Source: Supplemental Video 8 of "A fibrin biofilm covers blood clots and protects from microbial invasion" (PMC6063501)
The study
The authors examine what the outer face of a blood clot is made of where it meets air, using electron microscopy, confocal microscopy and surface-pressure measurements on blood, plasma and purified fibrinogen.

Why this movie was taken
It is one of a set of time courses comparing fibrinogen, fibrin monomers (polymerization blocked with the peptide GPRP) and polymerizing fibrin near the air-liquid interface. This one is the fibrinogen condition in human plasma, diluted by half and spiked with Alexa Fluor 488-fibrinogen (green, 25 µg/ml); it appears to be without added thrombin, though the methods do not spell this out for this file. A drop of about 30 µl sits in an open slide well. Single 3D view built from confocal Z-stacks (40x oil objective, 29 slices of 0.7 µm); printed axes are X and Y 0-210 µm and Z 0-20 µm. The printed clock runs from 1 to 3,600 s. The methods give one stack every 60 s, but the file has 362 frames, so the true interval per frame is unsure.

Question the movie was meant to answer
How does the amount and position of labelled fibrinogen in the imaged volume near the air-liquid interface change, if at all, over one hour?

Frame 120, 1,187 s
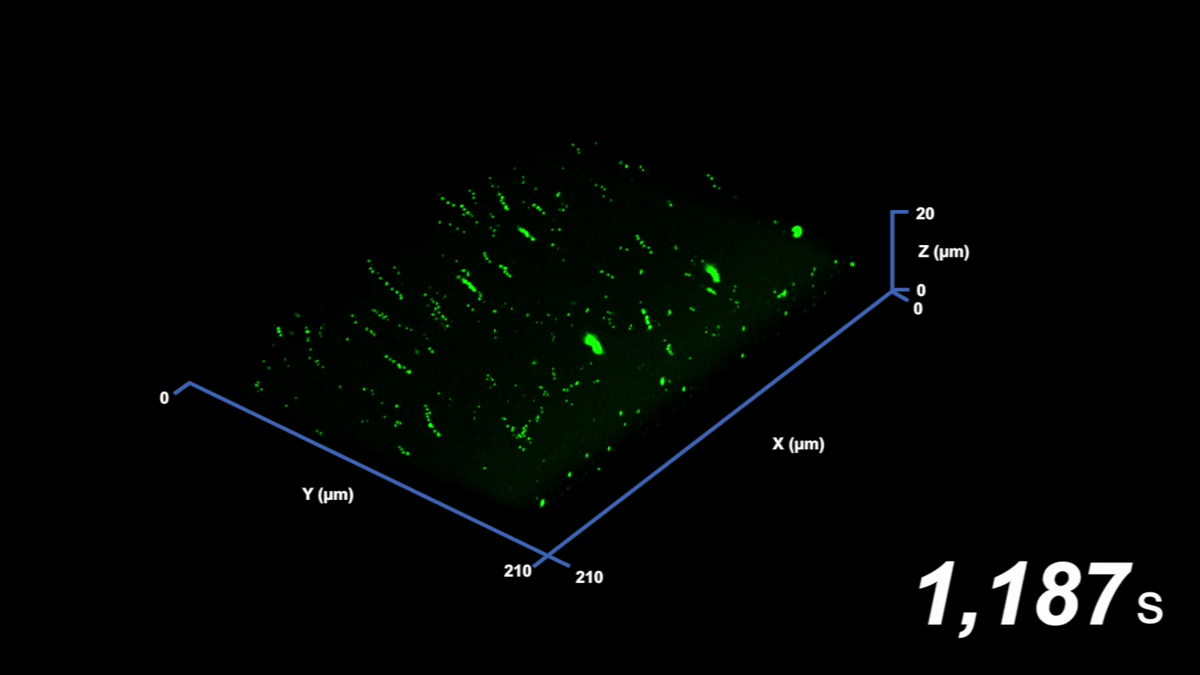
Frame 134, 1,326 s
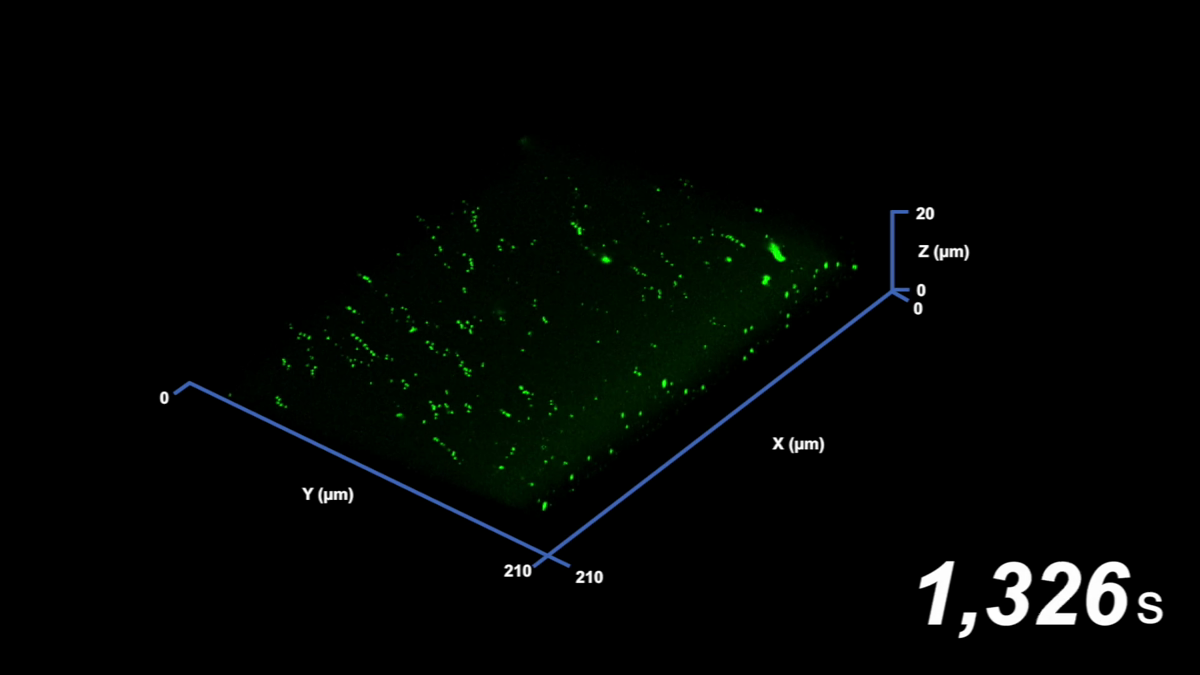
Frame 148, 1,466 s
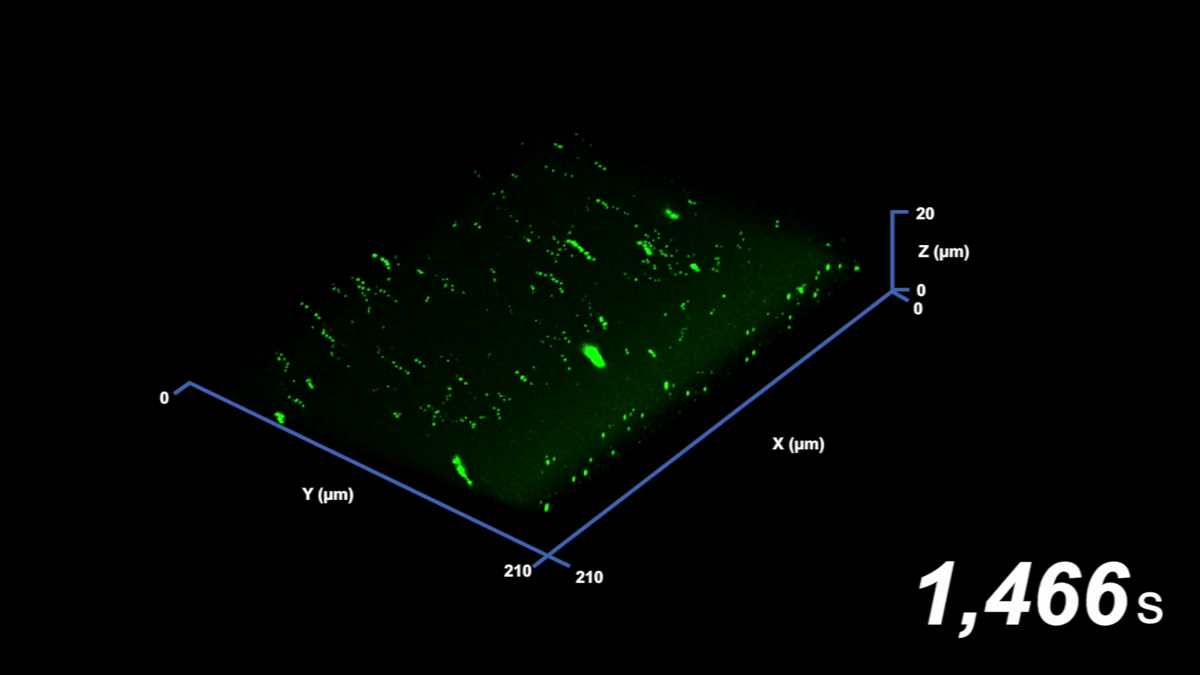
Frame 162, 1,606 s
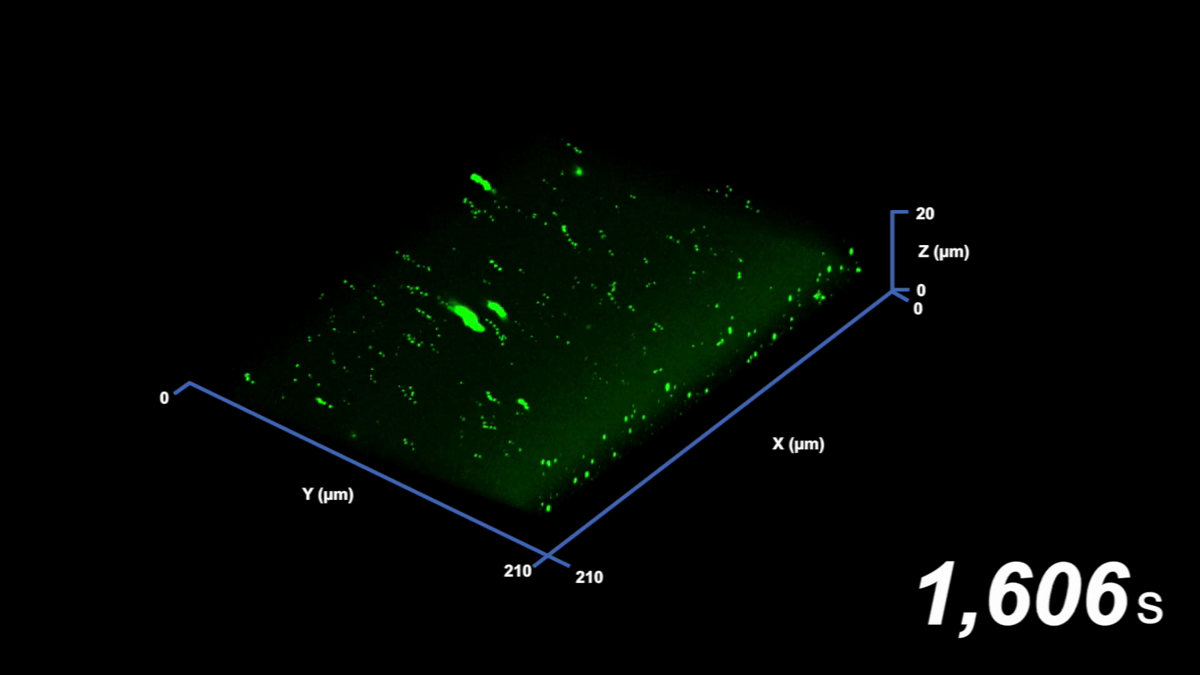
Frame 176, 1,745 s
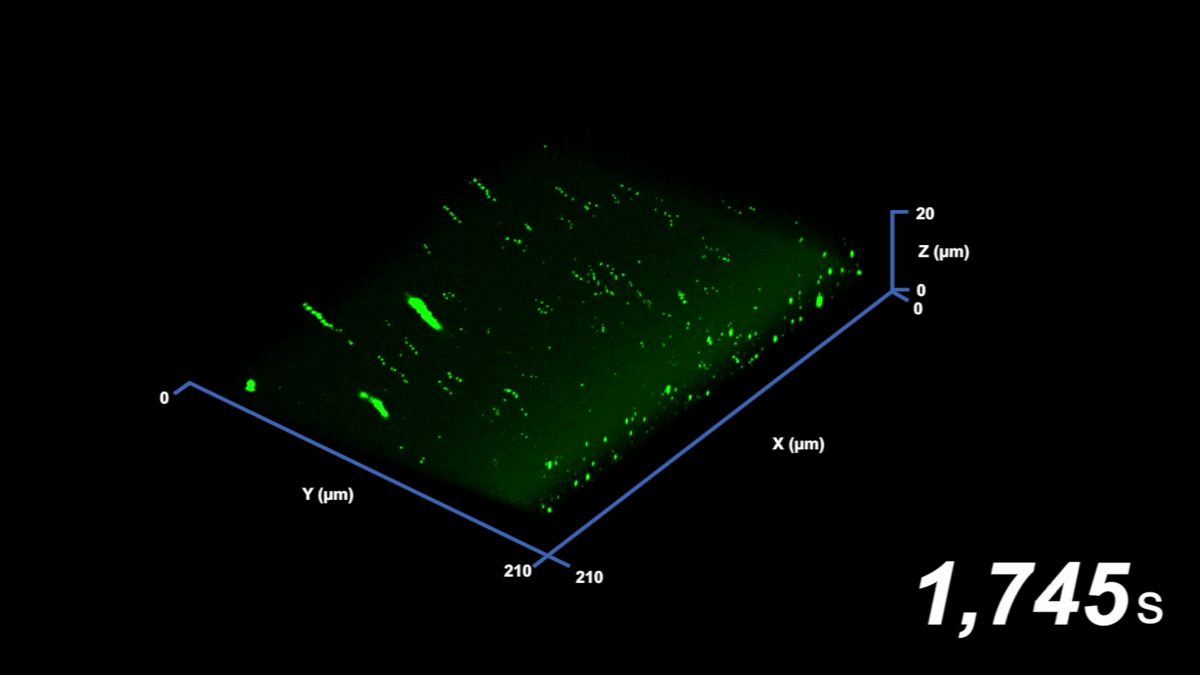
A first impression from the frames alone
A fixed population persists beside flowing plasma, as if the boundary were rigid. Seen: from about 1,187 s the specks along this edge keep their mutual spacing, and after about 1,600 s they barely move, while aggregates behind them drift away at roughly 0.2-0.9 µm/s and leave parallel trails. Known: a clean liquid-air surface is mobile, and adsorbed protein layers can become viscoelastic or solid-like. Inference: if this edge is the air boundary, mostly unlabelled plasma protein may already have formed a rigid film that pins the visible specks, so the specks would be tracers of an unseen film. Alternatives are specks stuck to the well wall or glass, or a stagnant zone next to a pinned contact line.

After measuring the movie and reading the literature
Specks lock into the plasma drop's surface
In one movie of plasma apparently without added thrombin, bright fibrinogen specks that reach the face of the drop stop wandering relative to one another and drift as a near-rigid sheet while specks behind stream past; their number keeps growing, and a solid-like protein skin is the likeliest cause but was not tested.

The decisive tests of a rigid protein film (reflection imaging, inert beads, surfactant in thrombin-free plasma, rheology) cannot be run on these files, so its existence here is inferred.

Where a drop of plasma meets air, proteins adsorb. This movie shows labelled fibrinogen in plasma, apparently without added thrombin, at the side of such a drop. The first reader saw specks holding their places along the near edge while others streamed behind, and proposed a rigid, largely unseen film.

The holding is real. Across about 52 distinct stacks, 2337 of 2658 edge specks (88%) are found again in the next stack, against 14% by chance and 51 of 494 (10%) behind the edge. They wander by only 0.05-0.15 um relative to one another per stack. A free micrometre speck should wander about 7 um (inference, assumed size).

Several details differ. The population is not fixed: it grows from 5 to about 112-120. It is not still from 1,600 s: the array drifts together and slows, as in all four other movies opened. It is not perfectly rigid: among 11 long tracks the drift falls with height (r = -0.93) and residuals grow with time, meaning slow shear, a tilting face or perspective. About 12% of specks are lost per stack.

The edge is very probably the air face: the paper draws its field on the free side of a drop placed mid-well, and the same face becomes a sheet with thrombin. Specks are held there in Movies 9 (379/494) and 6 (330/459); Movies 7 and 1 are inconclusive.

Why are they held? Stillness beside flow does not decide it: streaks shorten towards the face, but flow across any impermeable boundary must vanish. Missing diffusion is the better argument, and it holds when only eight specks are present, about 20 um apart. Specks in the top third of the face are held as well as the lowest (779/900 and 942/1059), which weakens adhesion to glass without excluding it. A solid-like adsorbed layer is likeliest (about 60%), then glass or contact-line adhesion (15%) and faint unintended gelling (12%).

The paper plots accumulation and shows stills of this condition but, in the passages read, not the immobility. Solid-like protein layers are well known, so this is a new case of a known kind, seen in one plasma movie without thrombin, one plasma movie with blocked polymerization and one purified fibrinogen movie.

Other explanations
1. Adhesion to glass, or at a pinned contact line (about 15%). For: field is at the drop's foot; flow slows towards the face; a stage or focus drift would carry glass-bound specks too. Against: specks in the top third of the face are held as well as those lowest (87% against 89%, residual 0.08 against 0.09 um).
2. Specks on the plastic well wall (about 5%). Against: drop placed in the centre of the well; Supplemental Fig 10A draws the field on the free side of the drop. No reflection image, so not excluded.
3. Sparse fibrin or gel at the face from unintended clotting (about 12%). For: mixes contain 5 mM CaCl2, and a slowly creeping gel would fit the growing residuals. Against: no fibres seen and the interior still streams at 3,600 s; purified fibrinogen in Movie 6 also holds specks.
4. Stagnant zone on a mobile surface (about 5%). Fits the flow gradient but not the missing diffusion.
5. Other or mixed causes, such as capillary attraction between specks (about 3%). Against: early specks are about 20 um apart.
Repeated frames are excluded as the cause: distinct stacks were compared and the interior fails the same test.

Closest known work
Nearest opened: PMC6063501 (the source; keyword passages and figures). Same: same face, fibrinogen accumulating there, proposed Langmuir film, AFM stiffness of the clot film. Left as new: specks re-found on the face of thrombin-free plasma with sub-micrometre relative motion while the liquid behind streams. PMC10137346 (opened, passages only): albumin at the air-water interface, viscoelastic modulus of globular protein films; same physics, different protein, no tracers, no plasma. PMC10503960 (opened, passages only): fibrin films on clots formed with biomaterials; no thrombin-free interface, no tracking. PMC5995853 (not opened, listing only): calculation of drag on a colloid at the air-liquid surface of a thin film, greater above a solid; relevant to rival 1. Solid-like protein layers at air-water surfaces are established knowledge. Ten searches listed no paper using fibrinogen aggregates as surface tracers; the search covers titles and abstracts of open papers only.

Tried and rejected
Tracking interior aggregates between stacks: fails (51/494 matched), so their speed and sign of direction are unknown. Still-beside-flow as proof of rigidity: rejected, flow is mainly perpendicular to the face. Fixed population and stillness from 1,600 s: rejected. Perfect rigidity: rejected or unproven, since drift varies with height. Drift as film motion: rejected, similar in the 4 other movies. Persistence in Movies 7 and 1: inconclusive, high mirrored chance. Late haze loss as depletion: not used. First tracking script stopped on empty stacks and was rerun.

